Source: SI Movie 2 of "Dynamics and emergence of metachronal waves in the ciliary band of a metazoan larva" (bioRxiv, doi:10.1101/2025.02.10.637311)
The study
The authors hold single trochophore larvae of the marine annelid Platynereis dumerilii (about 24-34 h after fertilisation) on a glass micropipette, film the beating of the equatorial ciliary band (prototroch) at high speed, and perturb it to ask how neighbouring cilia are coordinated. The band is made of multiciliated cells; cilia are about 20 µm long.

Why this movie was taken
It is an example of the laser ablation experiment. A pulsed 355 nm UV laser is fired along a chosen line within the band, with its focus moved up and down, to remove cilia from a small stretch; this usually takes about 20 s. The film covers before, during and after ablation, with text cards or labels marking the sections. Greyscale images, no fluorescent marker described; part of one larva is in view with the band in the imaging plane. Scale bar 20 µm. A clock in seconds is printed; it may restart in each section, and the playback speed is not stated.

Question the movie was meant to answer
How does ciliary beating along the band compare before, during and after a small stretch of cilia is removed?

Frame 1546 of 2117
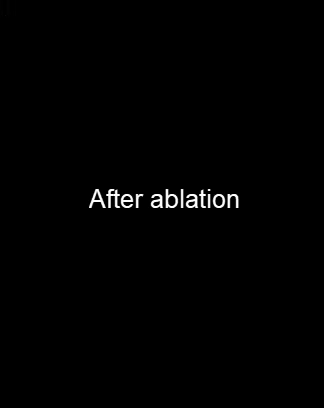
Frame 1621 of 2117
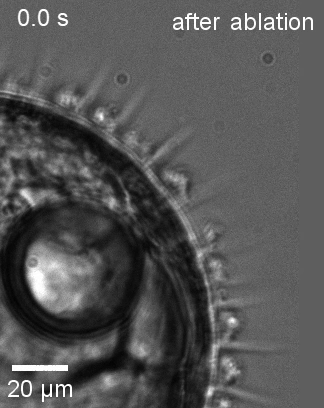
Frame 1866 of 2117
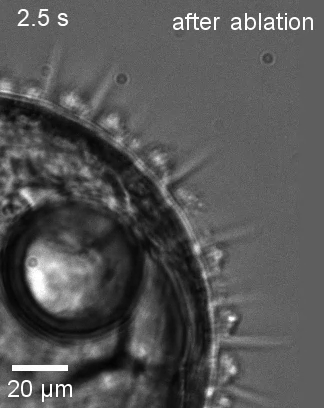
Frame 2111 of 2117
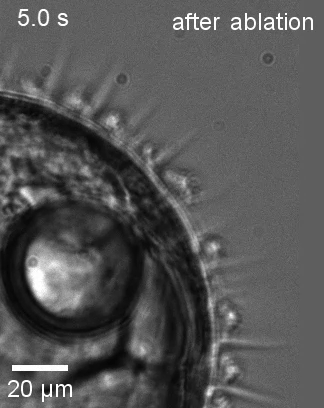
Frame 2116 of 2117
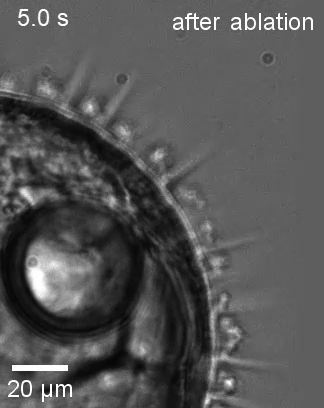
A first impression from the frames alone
A gap shorter than one wavelength lets two parts of one cell beat at different frequencies. Before ablation the two ends of this cell held a constant phase lag. Afterwards both sides show tuft-and-bundle crests, but my notes record their lag slipping about one cycle per 2.5 s, or two cycles in 5 s, across a still stretch of about 10 µm. The two parts share cytoplasm, membrane and probably nerve input, so none of these, nor flow across the gap, kept them locked. This points to short-range coupling through the cilia. It is one larva and one cut, and laser damage to the cortex or basal bodies under the gap could also have cut a coupling path through the cell surface.

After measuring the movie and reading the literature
Cut ciliated cell beats at two frequencies
In the one cut cell filmed here, cilia on either side of a strip about 8-16 µm wide that a laser had cleared stopped keeping time and drifted apart by one beat every two seconds, which is a main result of the source paper.

Not tested here: surface irradiation that spares cilia, graded gaps, and full-rate phase. Everything below concerns one cut in one larva; the mechanism is inferred.

The middle ciliated cell on the flank is one continuous patch before ablation and two patches afterwards, separated by a nearly motionless strip. The strip is 8-9 µm wide by a strict motion threshold and 11-16 µm by a looser one, and lies 24-29 µm from the cell's natural boundaries.

In this cell the first reader's observation holds. Before the cut, its ends drift by 0.03 cycles per second; afterwards they drift by 0.50, whichever stretch, filter band or height is analysed, and the second harmonic slips twice as fast. That is a little over two cycles in 4.6 s. Both fragments remain coherent within themselves. The controls are not perfectly flat: the intact neighbour slips at 0.06-0.08 cycles/s, with one-second excursions to 0.24, and another neighbour was too noisy to use. Even so, no one-second cross-gap value after the cut (0.37-0.57) overlaps these usable controls. Only every fourth frame was available, which aliases absolute frequency but not the lag. In intact Movie 1, three of three measured cells slip at most 0.025, and two of two between-cell comparisons slip 0.36-0.55. None of three other movies offers a comparable cut, so repetition rests on the paper.

The finding is the authors' own. Their text cites this movie, reports a frequency step across gaps inside one cell, and deduces short-range coupling, favouring steric contact. Figure 3 plots 41 ablations in nine larvae, with phase histograms. The reader's damage caveat remains fair: SI Figure 4 shows surviving stubs and basal bodies, but not that mechanical links survive. This movie also cannot separate contact from near-field flow.

Two side notes remain, neither proved. First, both fragments speed up together as the "after" clip starts, while slipping in phase, suggesting shared frequency control without phase locking; nerve control of beat frequency is known in this larva. A playback time-base change could look similar, and the frequency ratio is not strictly constant. Second, the upstream fragment is slower by 3-5%, whichever aliasing choice is made. The paper says gaps over 10 µm always leave upstream faster, but this gap straddles that limit depending on definition, and smaller gaps scatter both ways. I therefore count this as a confirmed, already reported result.

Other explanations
1. Laser damage to cortex, basal bodies or rootlets cuts a coupling path in the surface. For: focus swept through this region; no sparing control found. Against: SI Fig. 4, opened, shows stubs and basal-body dots in deciliated cells; that shows presence, not intact mechanical links, and is not this larva. About 0.15 as main cause.
2. Laser-induced detuning past the locking range. For: the paper reports post-ablation frequency shifts. Against: both fragments coherent; paper sees unlocking at small differences. About 0.08; may contribute.
3. Sampling artefact. Rejected: same sampling before and after, both intra-fragment lags flat, harmonic doubles. Under 0.01.
4. The gap is a natural boundary. Rejected: boundaries are 24-29 µm away and the site was locked before. Under 0.02.

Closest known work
Nearest: source preprint 10.1101/2025.02.10.637311, opened: same movie, result and interpretation, with many more cuts. Left as new: only numbers for this clip, and two unproved side notes (novel_case).
PMC5531833, passages opened: Platynereis ciliomotor circuit controls arrests and, via serotonin, beat frequency; no ciliary gaps in passages read.
PMC7017328, passages opened: Stentor coordination attributed to geometry, fibres and flow; no comparable ciliary gap with phase in passages read.
PMC4528573 and PMC10556628: search abstracts only; Volvox waves and a near-field coupling model, no cut.

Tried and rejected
Absolute frequency from kept frames alone: aliased, intermediate frames unavailable. Dominant-spatial-mode frequency mixed fundamental and harmonic; replaced by narrowband phases. Tuft-to-bundle order as a direction test: inconsistent between stretches, weak in the cut cell, and inconsistent in Movie 1 itself, so not used. Cell C as a control: too noisy. Movie 3: no suitable cut. Constant-ratio ramp as evidence for shared drive: weakened.

